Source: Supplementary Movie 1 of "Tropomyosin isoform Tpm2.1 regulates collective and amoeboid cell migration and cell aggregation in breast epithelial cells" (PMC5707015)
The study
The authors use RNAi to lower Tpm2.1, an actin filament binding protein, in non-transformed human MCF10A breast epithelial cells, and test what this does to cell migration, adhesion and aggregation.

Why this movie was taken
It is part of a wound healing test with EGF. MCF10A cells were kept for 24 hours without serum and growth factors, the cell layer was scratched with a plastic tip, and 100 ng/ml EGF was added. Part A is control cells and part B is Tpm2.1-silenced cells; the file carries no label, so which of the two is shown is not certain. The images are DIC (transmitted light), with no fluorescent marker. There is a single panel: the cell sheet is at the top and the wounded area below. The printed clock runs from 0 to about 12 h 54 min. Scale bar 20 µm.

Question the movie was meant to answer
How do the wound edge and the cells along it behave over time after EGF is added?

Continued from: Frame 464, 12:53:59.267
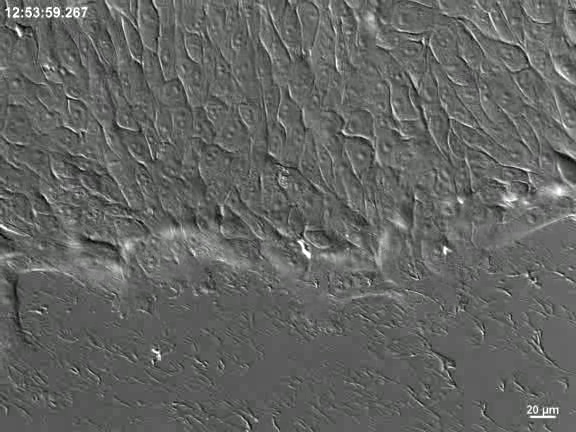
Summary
MCF10A cells move as a coupled sheet: border cells probably extend actin-driven lamellipodia downstream of EGF, adhesions turn these into traction, and junctions pull followers along. None of these molecules is labelled here. For the first minutes the sheet stayed still, and by 1 h 12 most of the edge had crept roughly 5-15 µm. By 2 h 24 one group led with a thin apron, and by 3 h 38 the apron had outrun the cell bodies, which later caught up. The concave stretch slowed, then sped up around 7 h and spread forward. From about 9 h 40 followers near the border at the early-filled end turned obliquely and pushed into it, while those deep behind the leaders nearly stopped although the apron kept advancing. The lagging end formed a lamella-like rim by 10 h 58, sharp again after 12 h. Six cells divided within the layer: five behind the edge (about 0 h 14, 3 h 54, 4 h 47, 8 h 50 and 9 h 46) and one border cell at about 11 h 28. Their daughters flattened back without gaps. By 12 h 54 most of the margin had advanced roughly 70-95 µm and the lagging end roughly 30-50 µm, leaving the wound open.

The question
The movie answers partly. It shows clearly that, after EGF, border cells advance slowly (roughly 5-7 µm per hour on average, 2-4 at the lagging end), unevenly and without breaking away, usually spreading thin lamellae before their bodies follow. The frames at 0 h, 3 h 38 and 12 h 54 show this best; 7 h 40 and 10 h 16 show the concave stretch becoming a broad front while followers stay packed and elongated toward the wound. Thick, refractile material hides parts of the true edge, so the rates are approximate. The movie cannot show whether EGF caused the movement, as there is no EGF-free control. The study's paired movie looks different: its edge advances as separate broad fingers and stretched border cells between stationary thick stretches. In MCF10A, losing the related isoform Tpm4.1 speeds wound closure and disrupts cell-cell adhesion (PMC5464889), so this cohesive sheet could be the control, but that is a guess. Neither file is labelled, there is one field each, and the paired wound lacks the residue strands seen here, which could itself change migration.

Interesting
First, a granular, vacuole-like body left the margin's refractile knot. From 7 h 40 to 12 h 54 it stayed almost in place while the front moved roughly 30 µm ahead. It could be a dying cell or debris stuck to the substrate that followers pass or engulf. I am confident of the lag, not of its identity; annexin V, membrane dye and z-stacks would test it.

Second, the five divisions behind the edge ran along or oblique to migration, the border cell's along the margin. Local tension or cell shape may orient spindles differently at the edge, but one border division is only a hint. Many divisions scored with tubulin and traction imaging, with and without myosin inhibition, would test this.

Third, the stretches with thick margins tended to lag. Torn material or poor adhesion may delay protrusion, making scratch damage a confounder for Tpm2.1 effects. I am moderately sure of the association, not the cause; comparing scratches with barrier-removal wounds, with paxillin imaged, would separate these.

